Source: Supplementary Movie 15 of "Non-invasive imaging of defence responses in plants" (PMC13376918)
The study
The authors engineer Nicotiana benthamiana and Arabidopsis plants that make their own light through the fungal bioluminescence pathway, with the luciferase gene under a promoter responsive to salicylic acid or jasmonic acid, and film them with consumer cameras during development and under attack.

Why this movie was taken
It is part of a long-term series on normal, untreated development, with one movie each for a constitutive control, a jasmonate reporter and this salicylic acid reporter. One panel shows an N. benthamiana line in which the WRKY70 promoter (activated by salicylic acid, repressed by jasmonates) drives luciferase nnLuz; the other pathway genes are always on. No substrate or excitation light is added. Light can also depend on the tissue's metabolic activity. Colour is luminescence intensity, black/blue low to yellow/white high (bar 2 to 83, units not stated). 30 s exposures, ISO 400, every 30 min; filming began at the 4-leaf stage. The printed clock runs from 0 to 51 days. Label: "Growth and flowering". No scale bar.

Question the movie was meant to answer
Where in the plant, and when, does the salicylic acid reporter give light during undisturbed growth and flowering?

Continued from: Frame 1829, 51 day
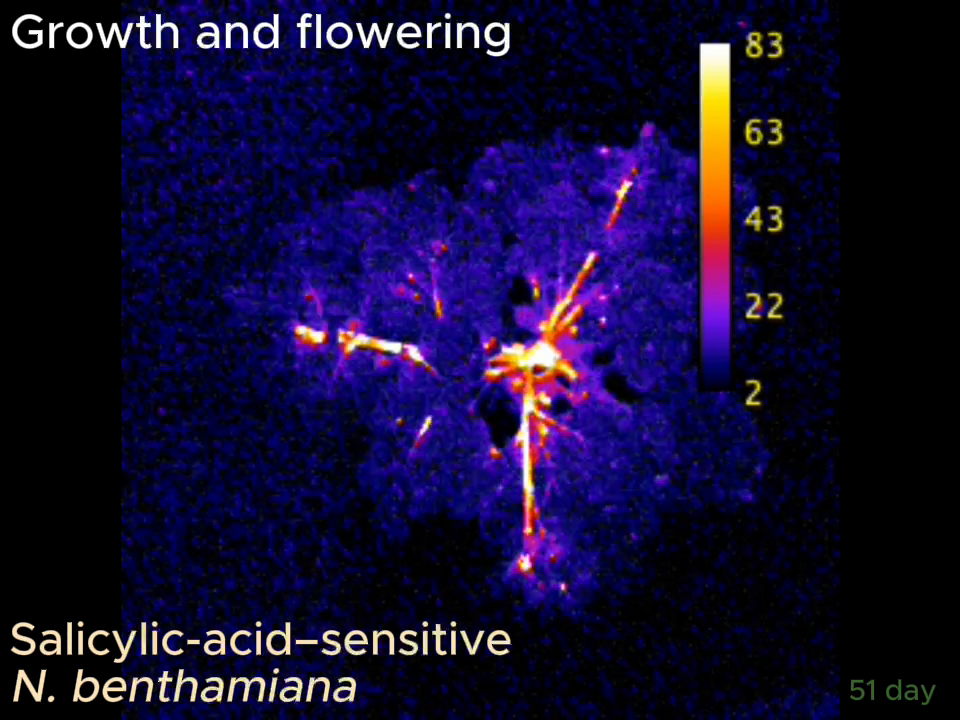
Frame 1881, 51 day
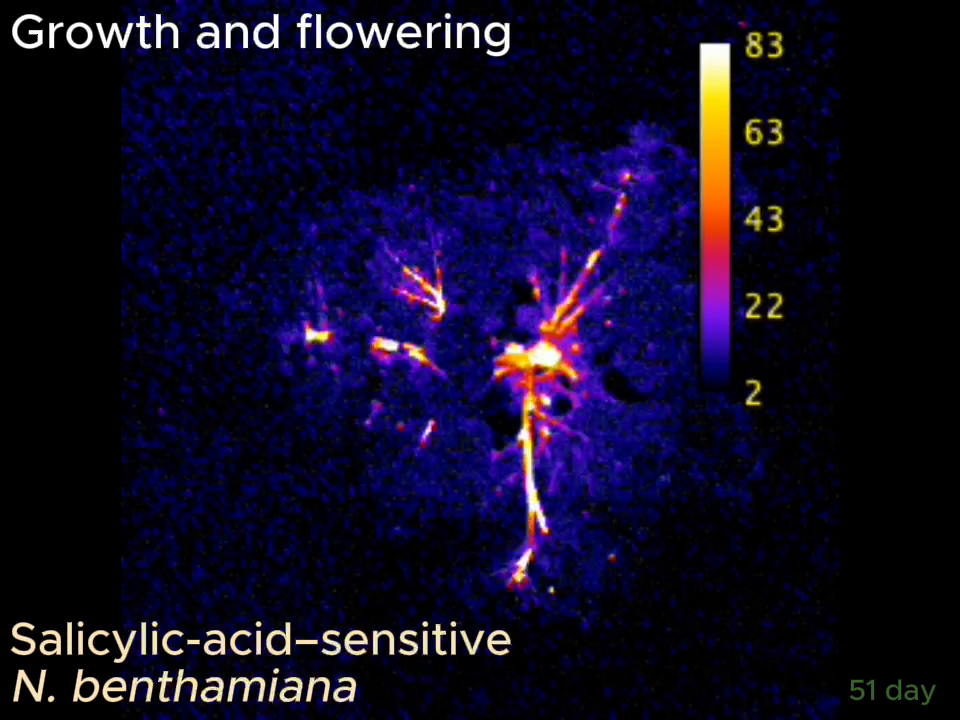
The plant passes through one more daily low, crest and deeper low of light, each weaker than the one before, while the flowering branches open new side organs. With the printed day stuck at 51, the daily cycle is the better timekeeper: a little over three cycles have passed since the label last changed. The constitutive and jasmonate plants dim at least as steeply over the same stretch, so the decline does not point to falling salicylic acid; shared growth conditions, or the metabolism of ageing shoots, are more likely.

Late on, the short strand above the left axis becomes a fan of bright prongs meeting at one node, probably pedicels or young leaf midribs on a side branch, and it brightens while the blades around it fade. The downward axis likewise forks near its end. New growth, local reporter activation or unmasking by a moving leaf could each contribute.

The left axis briefly closes its dark gap, then reopens it wider, which supports a moving organ blocking the light. The upper-right axis and the central cluster dim at the end, so the final drop is not confined to blades. No open flower is recognisable.

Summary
This *N. benthamiana* makes its own luciferin continuously but produces nnLuz only where the WRKY70 promoter is active, so its light reflects salicylic acid balance multiplied by luciferin supply and metabolism. The young plant stayed below detection through day 6, apart from a tiny, slowly separating pair of points. Between days 11 and 12 that site switched on within about 16 hours, then lengthened into narrow arms without gaining light. From about day 17, light was concentrated in the probable shoot apex, and organs growing away from it dimmed. From day 32 the apex became a crowded, strongly emitting cluster, probably including flower buds, while expanded leaves rose to a low level, with a plant-wide doubling late on day 37. On day 42, veins in at least six leaves brightened together within about six hours, then faded by day 46. From day 44 probable flowering branches elongated with top-of-scale light. The whole plant cycled about once a day, with crests rising until day 51 and then falling under a stopped clock, while branches kept extending and opened side organs.

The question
Partly answered. Reporter light is mainly in the probable shoot apex and youngest organs (day 21), then in the crowded tip (day 41) and elongating branches (days 48 and 51). Mature blades emit weakly and later, most clearly from day 48; veins flare transiently around day 42. The four-leaf plant is dark at day 0. Location and timing are therefore fairly clear at the level of shoot regions. Organ identity is not: darkness hides non-emitting tissue, overlying leaves and the printed scale bar block light, and I recognised no open flower, so emission from floral parts is unresolved. The constitutive line also has a bright tip and stems, dim expanded blades, the day 37 step, the daily cycle and the late decline, so these need no change in salicylic acid. The day 11 to 12 onset and the day 42 vein flare have no counterpart there and are the best candidates for WRKY70 regulation, though each line is one plant.

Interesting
First, the vein flare on day 42 began nearly simultaneously across leaves, while the constitutive plant hardly changed. It could reflect a stress, a mobile signal or a precursor surge in this plant. I am confident of the event but not the cause. Log watering and climate, film several plants of each line together, and measure salicylic acid, WRKY70 and nnLuz transcripts in veins and blades; a salicylic acid-degrading NahG background would test dependence.

Second, probable young organs emit strongly and dim as they expand. The constitutive plant does much the same, which favours richer luciferin supply or denser cells over developmental WRKY70 activity. I am moderately sure. Divide reporter light by constitutive light for each leaf age, measure nnLuz protein and transcript, and feed luciferin.

Third, light from the whole plant rises and falls about once a day, with similar timing in all three lines, and one strand's inner stretch is hidden around each low. Daily leaf movement probably explains the strand, and luciferin supply or metabolism the swings. I am sure of the rhythm but not of a circadian basis, since daily light or temperature could drive it. Film paired reflected-light images, immobilise leaves and test free-running conditions with accurate timestamps.

